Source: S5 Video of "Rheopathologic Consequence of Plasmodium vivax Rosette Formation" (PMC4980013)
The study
The authors take Plasmodium vivax-infected blood from patients in Northwestern Thailand, thaw cryopreserved isolates, mature the parasites in culture, and measure the mechanics of infected red cells with and without rosettes (uninfected red cells attached to an infected one), using micropipettes and microfluidic chips.

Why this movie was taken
It is one of several microfluidic clips of different infected cell types. Red cells in PBS with 1% BSA are pushed through a PDMS chip with 4 µm slits, pre-coated with BSA to limit sticking to the walls, at a stated constant pressure gradient of 0.1 Pa/µm. By its file number and caption, this clip follows a rosette-forming, schizont-infected red cell among other red cells; no label in the frames confirms this. There is a single colour camera view with no fluorescent marker described. Frame interval and scale are not given for this clip, there is no printed clock or scale bar, and many of the 1050 frames are repeats.

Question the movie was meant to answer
How do a rosetting infected cell and its attached uninfected cells behave at a narrow channel opening under flow?

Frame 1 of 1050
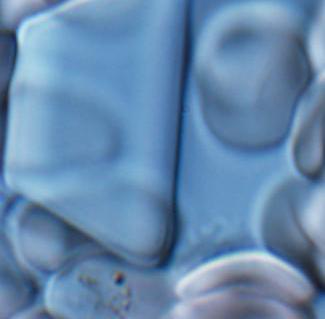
A mature *Plasmodium vivax* parasite has probably filled its host red cell, which now sits against the tip of a wedge-shaped PDMS pillar. A compact dark body inside it, surrounded by scattered granules, fits haemozoin, the crystal the parasite makes from the haem of digested haemoglobin. The pale interior around it suggests that much of the haemoglobin has been consumed. No other cell in view shows pigment, so the neighbours look uninfected.

An uninfected red cell has surplus membrane over a fluid interior and a spectrin network that bends and recovers, which lets it fold through gaps narrower than its resting diameter. The dimpled cell beside the pillar and the curved, stacked cells near its tip show that pliability. A schizont has a bulkier content and less room to deform, and in a rosette it also carries uninfected cells bound to its surface. The experiment asks whether flow strips those cells off, or whether they stay attached and hinder entry to the slit.

Only one pillar is in view, with the infected cell at the cut-off edge of the field, so this frame cannot show whether that cell is already wedged in the slit. Red cells press close on both sides of it. Contact alone cannot separate rosette adhesion from crowding; that will depend on whether the neighbours move with it or slide away. One still frame cannot show flow direction either.

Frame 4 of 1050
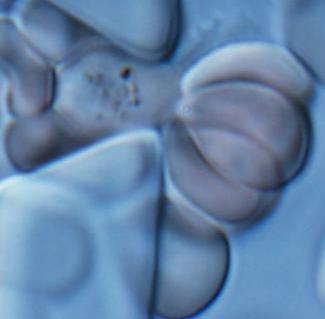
The infected cell is plugging the slit, and uninfected cells on its far side appear anchored to it. The wider view shows it wedged between two pillars, with its pigment-bearing body filling the funnel and its leading end narrowing at the opening. The haemozoin barely moves relative to the pillar tip, so the cell is stalled, probably because the schizont's bulk resists the squeeze.

Beyond the opening, several red cells fan out from one point at the infected cell's leading end. Their free edges shift and fold while their inner ends stay together. Open fluid lies around much of the fan, so crowding alone explains this poorly and rosette adhesion fits better, though the bonds themselves cannot be seen. Behind the infected cell, a folded red cell has come to press against it. That and the funnel's taper suggest flow toward the fan, putting the attachments under pull.

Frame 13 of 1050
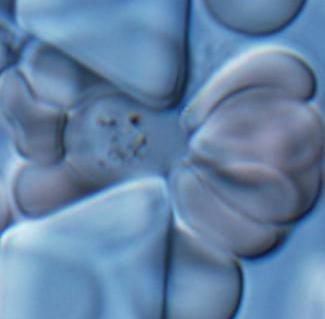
The infected cell stays jammed and its downstream uninfected cells stay attached, even as loose red cells go by. The whole scene shifts because the view moves, but the haemozoin keeps its place relative to both pillar tips, so the schizont has made no measurable advance. Free cells appear in the open fluid beyond the slit and are gone or displaced a few frames later, while the fan keeps the same members. That contrast strengthens the case for adhesion over crowding.

The fan's outermost cell bends and swings, and its neighbours change their folds, yet their inner ends remain gathered at the slit. The flexible membranes probably absorb much of the fluctuating drag, while the bonds hold at that small contact.

Upstream, several cells remain moulded against the infected cell while another comes and goes behind them. The folded one may be part of the rosette rather than a late arrival as I suggested, but flow pressing it into the plug would look similar.

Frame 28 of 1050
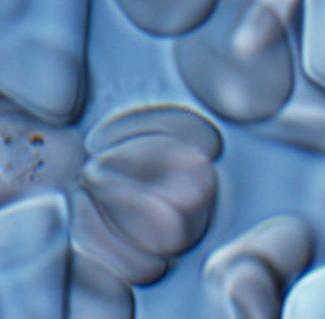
The rosette remains locked at the slit while blood keeps moving around it, so its stall is probably not due to loss of driving flow. Free red cells beyond the opening are replaced every few frames, most likely arriving through neighbouring gaps, yet the haemozoin keeps its distance from both pillar tips. The schizont still has not advanced.

The attached cells keep their shared anchor and only change posture. The outermost one, which had swung away from the others, folds down over the fan early on and then mostly stays there, with small lifts. Its neighbours ripple and overlap differently. If the plug blocks most flow through this slit, side currents may drive much of this flutter, and the pull on the bonds may be gentler than I implied.

A free cell comes up close to the fan's edge and is no longer there a few frames later, without visibly joining or removing a member. The cell along the lower pillar also stays, but shelter behind the pillar could hold it as well as adhesion.

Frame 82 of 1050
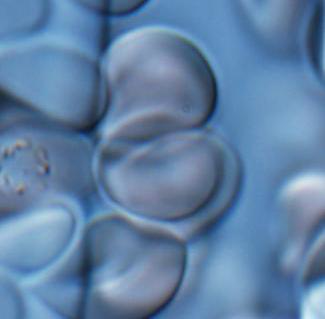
The uninfected cells rearrange around the trapped parasite without visibly leaving it, so the rosette bonds probably act as hinges rather than rigid clamps. The tight fan opens first. Then one cell swings onto the back of the upper pillar while the others turn more broadside and overlap below it. This posture then persists with only small flexing, and overlap prevents a reliable count. The cells still meet the infected cell's blunt leading end, but over a broader front than the single point I described.

Changing side currents could have turned them, as could weaker flow through the plugged slit; pillar shelter may now help hold them. Free cells touch the cluster's edge and move on, so brief contact is not enough to join it.

The parasite has not advanced measurably past the pillar tips. Its haemozoin now reads as a loose ring of grains, not the compact body I first described, although focus has shifted. Late schizonts usually clump their pigment, so the stage remains uncertain.

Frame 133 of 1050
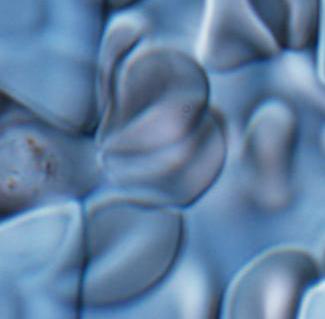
The rosette has pivoted again about the slit and has probably shed one or two of its uninfected cells. They hold the overlapping posture for roughly the first half of the interval. Then a disc slides off the cluster's upper edge and is gone within a few frames. Soon afterwards a second disc emerges from under the cells in front of the slit, moves clear and disappears, leaving a single broad outline where two had overlapped. Either disc could be a passing cell, but the second starts inside the cluster's outline, so release of a member is the likelier reading. A rosette can evidently lose cells one at a time while the rest hold.

The cells that stay keep their inner ends at the infected cell's leading end while their free ends move. One ends nearly edge-on against the upper pillar's back, and the others form a narrower fan, so the broader contact I described was probably partly overlap. This supports a small, flexible attachment rather than cells simply resting against each other.

The cell behind the lower pillar does not join the swing, and the fan partly draws away from it. It may be held mainly by pillar shelter, although a separate bond remains possible. Shifting wakes from passing cells probably drive the swing. The haemozoin shows no clear advance past the pillars, so this motion has not freed the schizont.

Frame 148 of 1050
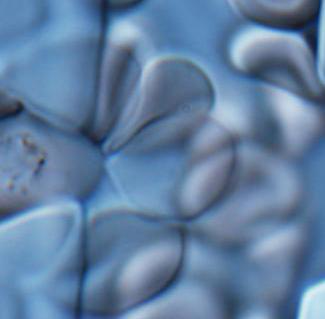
The rosette's attached cells are being drawn out from the schizont without letting go, so the bond is probably carrying tension through a small patch of membrane. The fan keeps its posture through most of the interval, then opens quickly near the end. The upper member peels away from the cell behind the pillar and becomes a teardrop, its narrow neck ending at the infected cell's leading end. The member below spreads out with a taut-looking straight edge and a pale middle. The darker patch at its far side comes and goes from one moment to the next, so it is more likely a passing cell overlapping the rim, or a changing tilt, than haemoglobin pushed outward by stretching.

The schizont's front now looks rounded, with a wedge of clear fluid between much of it and that member, which favours a local bond over broad contact. The cell behind the lower pillar still meets this member at a pointed corner, so shelter alone explains it less well than I suggested, although overlap remains possible. The haemozoin shows no clear advance.

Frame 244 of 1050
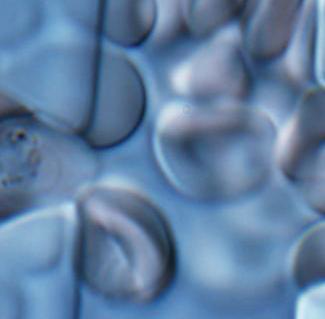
The rosette has lost most of its downstream fan and the cell behind the lower pillar, yet the schizont remains jammed, so its own bulk is probably enough to hold it in the slit. For most of the interval the attachment holds: the teardrop cell keeps its neck at the schizont's leading end, and the member below fills out again. Then, late and abruptly, the cluster comes apart in steps. The cell behind the lower pillar goes first, leaving bare fluid against the pillar. The broad member is swept up behind the teardrop, its corner still tapering to the slit, and is lost from there next. The teardrop keeps its neck slightly longer, then that anchor disappears too. Losses one after another suggest that each cell had its own hold. More free cells crowd the outflow, so a surge or collisions may have broken the bonds, but no break is itself seen.

A smooth-edged disc now rests against the upper pillar's back, probably the member sheltered there, which spreads once the teardrop no longer lies beside it. A folded cell now sits at the lower pillar's corner with its inner end beside the slit. It cannot be the cell that stayed there before without having left and returned. An elongated cell lay across the schizont's front just beforehand, so this is probably a fan member, perhaps the teardrop, that swung across, though a newcomer is possible. The haemozoin shows no clear advance.

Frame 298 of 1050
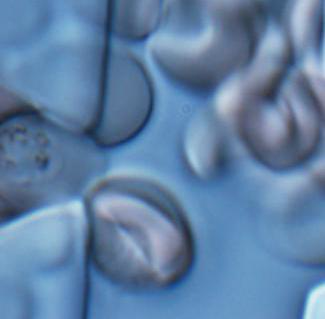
The schizont remains stuck without most of its downstream fan, and the cells that left have not been replaced, so the parasite's own bulk is probably enough to hold it. Free cells turn over in the outflow but none visibly binds.

Two companions stay. The folded cell at the lower pillar's corner keeps its fold and its contact beside the slit, even as others pass close by, which fits adhesion or shelter. The upper one is not simply resting against the pillar's back: a change of focus shows its outline continuing past the pillar's edge, so it may be partly wedged above or below the PDMS, unless the wall's optics mislead.

The haemozoin stays in place relative to the pillars, but its grains change arrangement. In living parasites these crystals can tumble within the digestive vacuole; here, refocusing could contribute.

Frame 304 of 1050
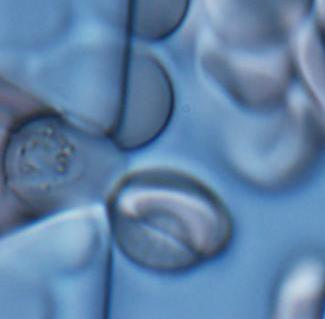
The cell behind the lower pillar behaves like a tethered rosette member. It swings outward, falls back toward the pillar and swings out again while keeping its corner beside the slit. At the end its outer part stands off the pillar face, but the inner corner has not followed. A cell held only by shelter should drift as it turns, so a local bond is now more likely, although a pinch at the pillar edge could make a similar hinge. Free cells stream past and none joins; their wakes probably drive the rocking.

The haemozoin has not advanced relative to the pillars. A faint rounded border around it suggests the parasite body sits behind the narrowest part, while a smoother tongue of host cell reaches into the slit. The parasite's bulk may therefore be what blocks passage. The tongue's grey tone resembles the uninfected cells, so more haemoglobin may remain than I first suggested.

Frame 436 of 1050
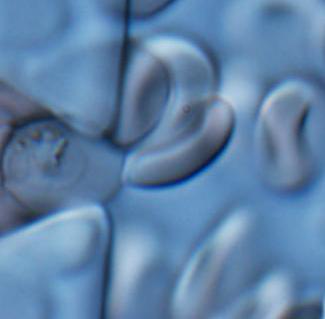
The uninfected cell beyond the lower pillar has swung across the schizont's front while staying attached to it. It rocks about its inner corner for most of the interval, once lifting toward the slit and falling back. Near the end it lies directly across the infected cell's front, its inner end still at the slit; immediately afterwards its place behind the lower pillar is bare, and a folded cell reaches from the same point toward the upper pillar. Catching it partway across makes replacement by a new cell unlikely. A bond to the infected membrane explains the pivot better than the pinch at the pillar edge that I allowed for. The outline has two broad lobes, so it could be one loosely folded cell or two lying together. Free cells now pass behind the lower pillar, so a shifting side current may have pushed it over.

The upper companion, a smooth disc until then, gains a dark, dimple-like centre just as the arriving cell overlies it, which suggests that it is being pressed or overlapped.

The haemozoin grains regroup within a rounded parasite outline that does not advance, consistent with crystals moving in the digestive vacuole, though focus could contribute. No separate merozoites are visible, so the schizont stage remains unconfirmed.

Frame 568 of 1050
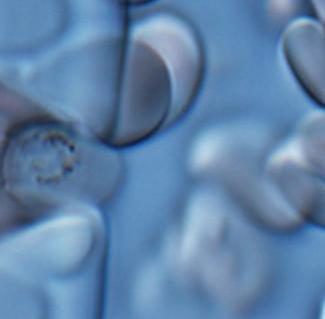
The rosette's mobile cell stays tethered while it swings through a wide arc. Early on it drops from near the upper pillar back into the outflow, where its fold opens and closes with its inner end beside the infected cell's front. Late in the interval it opens into a dimpled disc, then tips quickly up over the pillar-side companion. Both moves are caught partway. Repeated pivoting about one point supports a bond to the infected membrane. At the end the schizont's rounded front is clear, so any remaining bond would lie near the upper pillar tip.

Midway, another depth of the same slit comes into view: the pillars and the tethered cell keep their places. Here a deformed body is threaded between the pillars, with a rounded bulb standing in front of the opening for as long as this depth is shown. It is probably another red cell squeezed in above or below the parasite, so the plug may not span the whole channel height; a fold of the host cell at that depth is possible. Afterwards a bright patch lies between the schizont's front and the tethered cell. By the time that cell tips upward the patch has gone and the front looks smooth and convex, so the threaded cell may have slipped out. The tethered cell could therefore have been held partly by this trapped neighbour.

The haemozoin again forms a loose ring, without advance.

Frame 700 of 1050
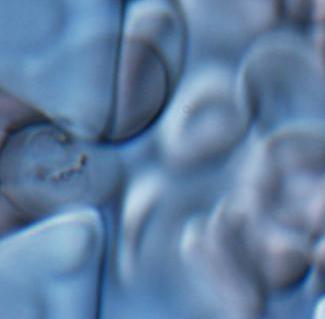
The schizont stays lodged, and its visible front has no swinging cells attached for most of the interval, so the plug again holds without a downstream fan. The mobile cell I described stays nested over the companion behind the upper pillar, flexing and changing its fold but never swinging back into the outflow. This posture weakens my inference of a bond to the schizont: pillar shelter or attachment to the companion could also hold it.

The outflow briefly opens beyond the slit, then fills with changing, deformable red cells, so flow continues around the plug. At the end a folded cell lies beside the schizont's lower front edge, but one close pass cannot show that it has bound.

The haemozoin keeps a loose ring until late, then regroups into a curved row closer to the slit while the host cell's outline barely moves. Pigment is therefore probably shifting within the parasite, or the parasite turning inside its host, though refocusing may exaggerate this.

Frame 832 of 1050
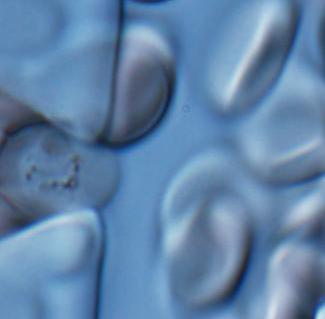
The schizont remains jammed with its downstream front bare, so this plug probably needs no rosette cells beyond the slit to hold it. The folded cell that lay beside its lower front edge is gone soon afterwards, which makes that contact a pass rather than a lasting bond. Other red cells keep replacing one another in the outflow, some overlapping in loose groups, but none visibly joins the schizont's smooth, rounded leading end. A brief view at another depth shows the same smooth front filling the slit, with no cell threaded beside it now.

Behind the upper pillar, the companion's outline repeatedly continues as a nearly complete disc across the pillar edge. Similar rounded outlines appear within both pillars, so cells may be trapped in a thin gap above or below the PDMS. The companion is therefore weak evidence for rosette adhesion. The mobile cell is still there: the other depth shows it folded narrowly against the pillar's back, tapering toward the pillar tip, so the blurred cap seen over the companion is this cell out of focus.

The haemozoin spreads back into a ring, then opens into a U within the same stalled host cell, consistent with pigment rearranging inside the parasite, though focus also changes.

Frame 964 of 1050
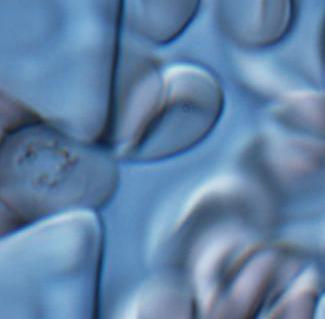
At least one uninfected cell remains tethered near the schizont's front, because it swings out into the outflow and back with its inner end held at the slit. For most of the interval the mobile cell lies nested over its companion behind the upper pillar, the two outlines closely overlapped. Near the end it shifts outward and then stands across the schizont's front as a folded teardrop, free on all sides except where it tapers to the junction of the schizont's front and the pillar tip. The companion left behind the pillar becomes a plain smooth disc again. Within a few frames the teardrop tips back toward the companion.

The companion's staying put shows that the two are held differently: it may be only trapped or sheltered, whereas the mobile cell lies in open flow and does not wash away. A narrow neck under drag fits a small adhesive patch, though a pinch at the pillar tip could look similar.

A free cell comes close to the schizont's lower front and is soon gone, so proximity again does not produce lasting binding. The haemozoin closes from a U back into a loose ring, while the schizont makes no clear advance.

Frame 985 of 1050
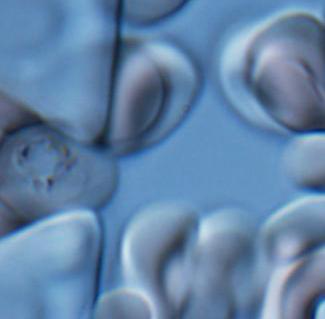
Two uninfected cells probably remain held at the schizont's upper front edge, and the one drawn out as a teardrop has swung back over its partner behind the pillar. The return is quick. After that, the outer cell narrows and widens while their lower ends stay beside the pillar tip. At the end its narrow neck has given way to a broader, rounded base, as expected when the pull on an elastic membrane eases. Both outlines are now clear, one lying over the other.

Changing side flow probably drives the swing, and the return to the same corner fits a flexible tether. Shelter behind the pillar, or a bond between the two cells alone, remains possible. Free cells pass close to the pair, and one briefly occupies the space behind the lower pillar, but none joins.

The schizont does not advance. Its haemozoin gathers into a few denser clumps around a pale centre, though focus may contribute.

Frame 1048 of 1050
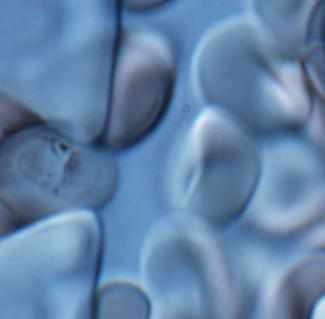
The rosette ends the clip with its schizont still lodged and two uninfected cells still lying one over the other beside its upper front edge. The outer cell flattens against its partner, springs back to a broader, rounded shape and flattens again several times, ending flattened. Elastic recovery of the membrane explains the springing back. What squeezes it is less clear: it flattens when cells crowd close, but it is also flat at moments when the nearby outflow is empty, so unseen changes in side flow are likely to matter as much as collisions. The pair does not swing out, so this interval adds little evidence for a bond to the schizont. A rounded cell farther along the lower pillar also stays put without touching the schizont, showing that staying near a pillar does not prove rosette adhesion.

The haemozoin shifts from a ring into clumps toward the parasite's leading side, exposing a pale rounded area behind, while the host cell's front stays fixed. Internal rearrangement or parasite rotation is likely, with focus a possible contributor; neither frees the cell.

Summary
A *P. vivax*-infected red cell blocks a slit because the parasite inside is bulky and probably resists squeezing, while uninfected red cells bend and fold readily. The infected cell, marked by haemozoin, lies at the edge of view at frame 1 and is seen wedged between two pillars by frame 4. It never passes through. Where its front is bare (about frames 241–1045), the front stays a nearly constant short distance beyond the pillar edge; by about frame 545 it is smooth and convex.

Several uninfected cells fan out downstream. From frame 4 they swing, overlap and stretch while their inner ends stay near the infected cell's front, consistent with rosette bonds acting as hinges. One or two probably leave at frames 111–125. At about frames 229–241 the rest of the cluster comes apart in steps: the cell behind the lower pillar goes first, then the broad member, then the teardrop's anchor. The infected cell remains jammed, so most of the downstream fan is not needed to keep it there.

One folded cell, or two lying together, then occupies the lower pillar's corner from about frame 241, probably having swung there from the fan. It crosses to the upper side at 419–421, returns to the outflow by 449, tips up over a companion behind the upper pillar at 543–545, and swings out once more at 957–961. Two cells remain there at frame 1048. Free cells keep passing without visibly joining.

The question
The movie answers this partly. The infected cell is already in the funnel, stalls and does not clear the slit (frames 4–1048). Its attached cells lie downstream, so they reached the far side while it did not; how they got there is not shown. They pivot and deform under flow (frames 82, 133, 148), and most are lost by frame 244. Frames 298 and 1048 show the infected cell still lodged with its front largely clear.

The movie cannot show how much rosetting adds to the blockage. The paper's S4 clip shows a schizont-infected cell without a rosette also stalled in such a slit, with red cells packed behind it, so the parasite's bulk may be sufficient. Bonds, local force and rosette identity are not directly visible, and pillar shelter, pinching or a neighbour trapped in the slit could hold some cells.

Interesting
1. Haemozoin shifts between a ring (frame 82), a curved row (frame 700) and clumps (frame 1048) while the host cell stays lodged. Crystals may be moving in the digestive vacuole, or the parasite may be rotating inside its host. The paper's S1 clip also shows pigment changing arrangement in an infected cell held on a pipette. I am moderately sure the motion is real, though focus changes contribute. Fast focal stacks, with and without flow and in killed parasites, would test this.

2. An uninfected cell swings between both sides of the slit about one point, caught partway at frames 419, 447 and 543, which suggests a small, flexible bond. Confidence that the same cell pivots is moderate. A body threaded through the same slit at another depth (frames 501–519), absent at that depth by frame 581, might have been part of the anchor. Labelling individual uninfected cells, imaging the full channel height and reversing side flow would separate a bond from a pinch or replacement.

3. Free cells repeatedly touch the rosette or infected cell without lasting attachment. Binding may need longer contact, a particular membrane patch or a susceptible partner cell. Confidence is moderate for the lack of visible recruitment and low for the cause. Holding cells together by micropipette for set times, then measuring detachment force, would test this.

